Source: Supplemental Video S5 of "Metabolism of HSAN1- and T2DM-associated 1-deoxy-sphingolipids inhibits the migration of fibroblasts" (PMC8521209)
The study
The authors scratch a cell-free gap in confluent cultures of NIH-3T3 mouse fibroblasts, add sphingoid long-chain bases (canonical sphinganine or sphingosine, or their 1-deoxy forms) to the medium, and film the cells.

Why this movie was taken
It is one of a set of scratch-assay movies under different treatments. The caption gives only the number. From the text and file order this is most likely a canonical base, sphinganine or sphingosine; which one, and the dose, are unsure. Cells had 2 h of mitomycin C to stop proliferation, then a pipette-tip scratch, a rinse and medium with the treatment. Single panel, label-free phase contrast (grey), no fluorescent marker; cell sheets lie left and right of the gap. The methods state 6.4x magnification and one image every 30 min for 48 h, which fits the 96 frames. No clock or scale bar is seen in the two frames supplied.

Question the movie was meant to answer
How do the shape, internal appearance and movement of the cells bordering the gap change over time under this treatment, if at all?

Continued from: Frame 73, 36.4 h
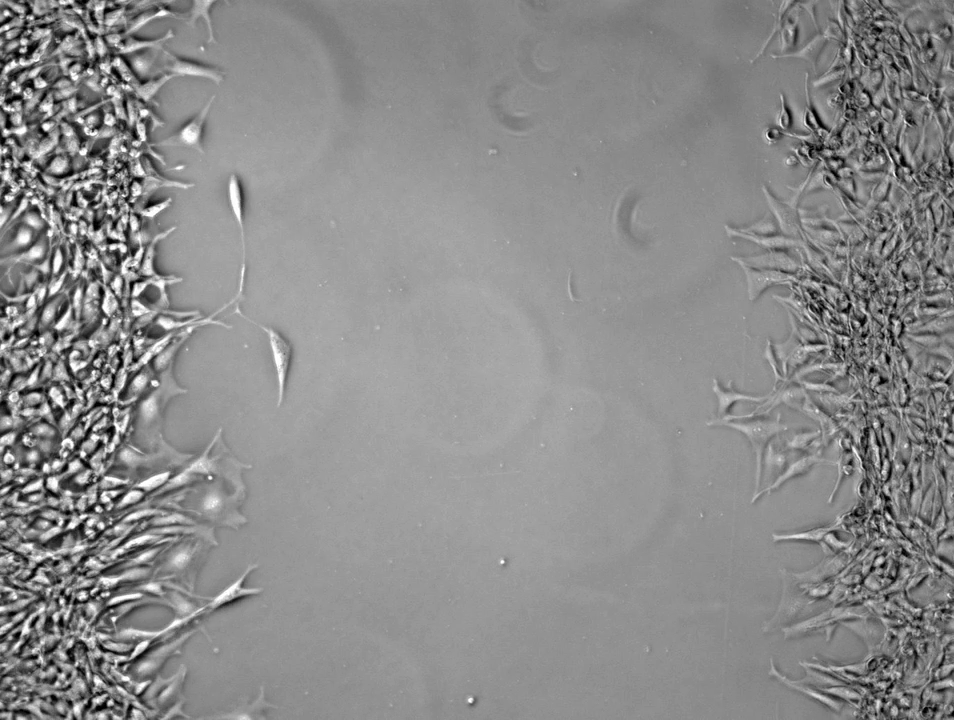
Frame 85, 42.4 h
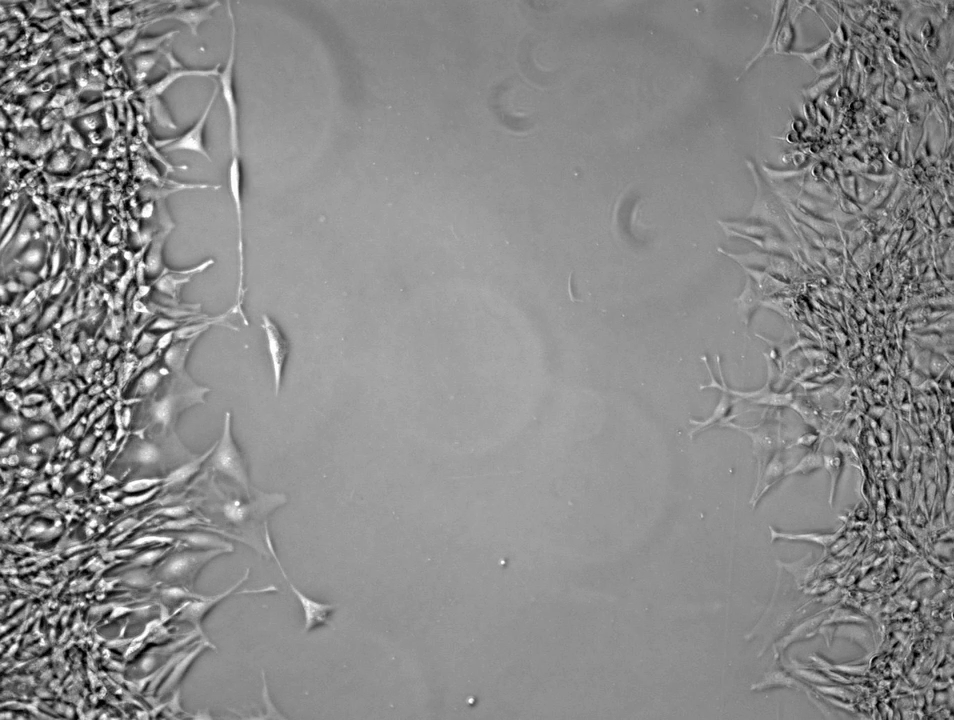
The fibroblasts can now repolarise while migrating, letting one lower-left border cell leave its original anchor. Its forked spindle swings its body into the gap by 38.4 h, then one arm becomes the new rear beside the flat lamella while the other keeps leading. The old tail parts by 40.9 h, leaving a free-ended strand at the border, and a broad fan forms ahead of the new thin tail. This fits winner-take-all competition between Rac-driven fronts, with myosin II and adhesion turnover freeing the losing side.

The lower leader's tether parts by about 40.4 h, but the cell shortens slightly instead of advancing, so my suggestion that the tether held it back is weakened. Weak polarity or front adhesion is possible. The upper leader stalls as a branching border cell meets it and joins it in a chain.

On the right, slender forked processes push outward while the stranded cluster draws back into a rounded clump, so its recovery is not stable. Most of the gap remains empty.

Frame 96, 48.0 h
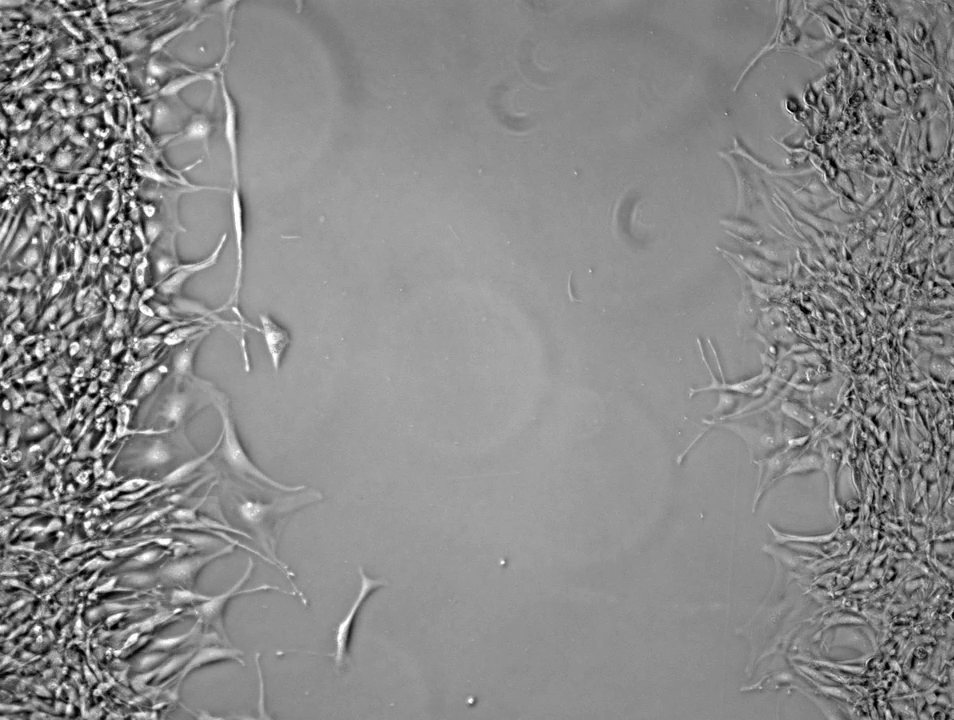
The fibroblasts end the recording motile and well spread, but contacts and changing polarity keep turning protrusion into little net travel. The fan-shaped cell on the lower left stays tethered through 45.0 h, then becomes multipolar, and its tail gives way over 45.5–46.0 h. It then elongates along the gap, with a broad tip at one end and a thin trailing process at the other, as expected when one Rac-driven front wins. A slender border process had already lengthened along the tail before it broke and now ends in a beaded tip on that path, so it is probably a follower, though tail remnant may contribute.

Nearby, the angular cell joins a flat neighbour, arching over bare substrate, while the lamella below extends outward. The stalled lower leader shortens and is touched by a border process by 47.0–48.0 h.

Right-border processes lengthen, and the stranded cluster loosens again, leaving fewer rounded cells. About 70% of the original gap remains empty at 48 h. The flat and leading cells contain fine granules near the nucleus but no conspicuous vacuoles. The early tearing proved largely recoverable; without an identified control, slow closure cannot be assigned to the base.

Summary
Fibroblasts cross bare substrate by pushing out actin-driven fronts, gripping through new adhesions and pulling the rear forward with myosin II. With mitomycin present, filling should mainly reflect spreading and migration. Here the crowded sheets first failed mechanically: the left border recoiled by 0.5 h, both sheets tore internally from about 1 h, and many cells rounded or clumped by 4.5 h, when the gap was about 3% larger than at the start. Contractile pull probably exceeded adhesion, although transient toxicity could contribute. The largest left tear kept widening until about 9 h. Pointed processes appeared from about 6 h on the left and 10–11 h on the right. By 17.2 h spindle-shaped cells bordered both sides, clumped cells were respreading, and the gap was back to its starting area. By 30.8 h most internal tears had filled or narrowed, while two leaders had steered apart on thin tails. From 36 to 48 h, broad lamellae joined the spindles, but contacts and competing fronts repeatedly redirected cells. Both fringes advanced individually or in chains, taking roughly 1% of the original gap per hour after 17 h; about 70% was still empty at 48 h.

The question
The movie answers this partly. Border cells changed from compressed ridges (0.0 h) to retracted, partly rounded cells (4.5 h), then pointed spindles (17.2 h), and finally a mixture of long spindles and flat, broad cells (48.0 h). They became persistently motile, but made limited net progress. Internally, I saw early granularity in thick, contracted bands and later fine granules near the nuclei of spread cells, but no conspicuous vacuoles. This absence is informative, because vacuole-filled cells are plain in two companion films at the same scale (Videos S2 and S4). So the cells show no lasting, widespread block of protrusion or spreading. Compared with the five companion films I could see, whose treatments are not labelled, this one is intermediate: at 48 h the empty share of the original gap was about 43% and 52% in the two fastest and 81–89% in the other three. Only S7 also tore internally in the first hours. Whether the treatment caused the early collapse or slowed closure cannot be answered without knowing which film is the untreated control, and the base and dose remain uncertain.

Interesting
First, tearing and rounding were largely reversible, here and apparently in S7. This could mean transient adhesion loss from rinsing and tension in these particular layers, or a base effect relieved as cells metabolise it; canonical bases can be phosphorylated and cleaved, whereas 1-deoxy bases, lacking the 1-hydroxyl, escape this route [PMC4505451]. I am confident of the recovery, not its cause. Vehicle and rinse-only controls, myosin inhibition, and lipid measurements over time would separate these.

Second, contact seems to turn cells along the gap: leaders diverged by 30.8 h, and an elongated chain lay parallel to the left border at 48 h. Contact inhibition of locomotion or tethering could explain it; confidence is moderate. Sparse-cell tracking with a Rac reporter, plus laser cutting of tethers, would test this.

Third, some border cells became very broad and flat by 48 h beside narrow spindles. This may be stronger spreading at low density, or mitomycin-induced enlargement and senescence; confidence in the cause is low. Comparing cells with and without mitomycin for area, DNA damage and senescence-associated β-galactosidase would help.

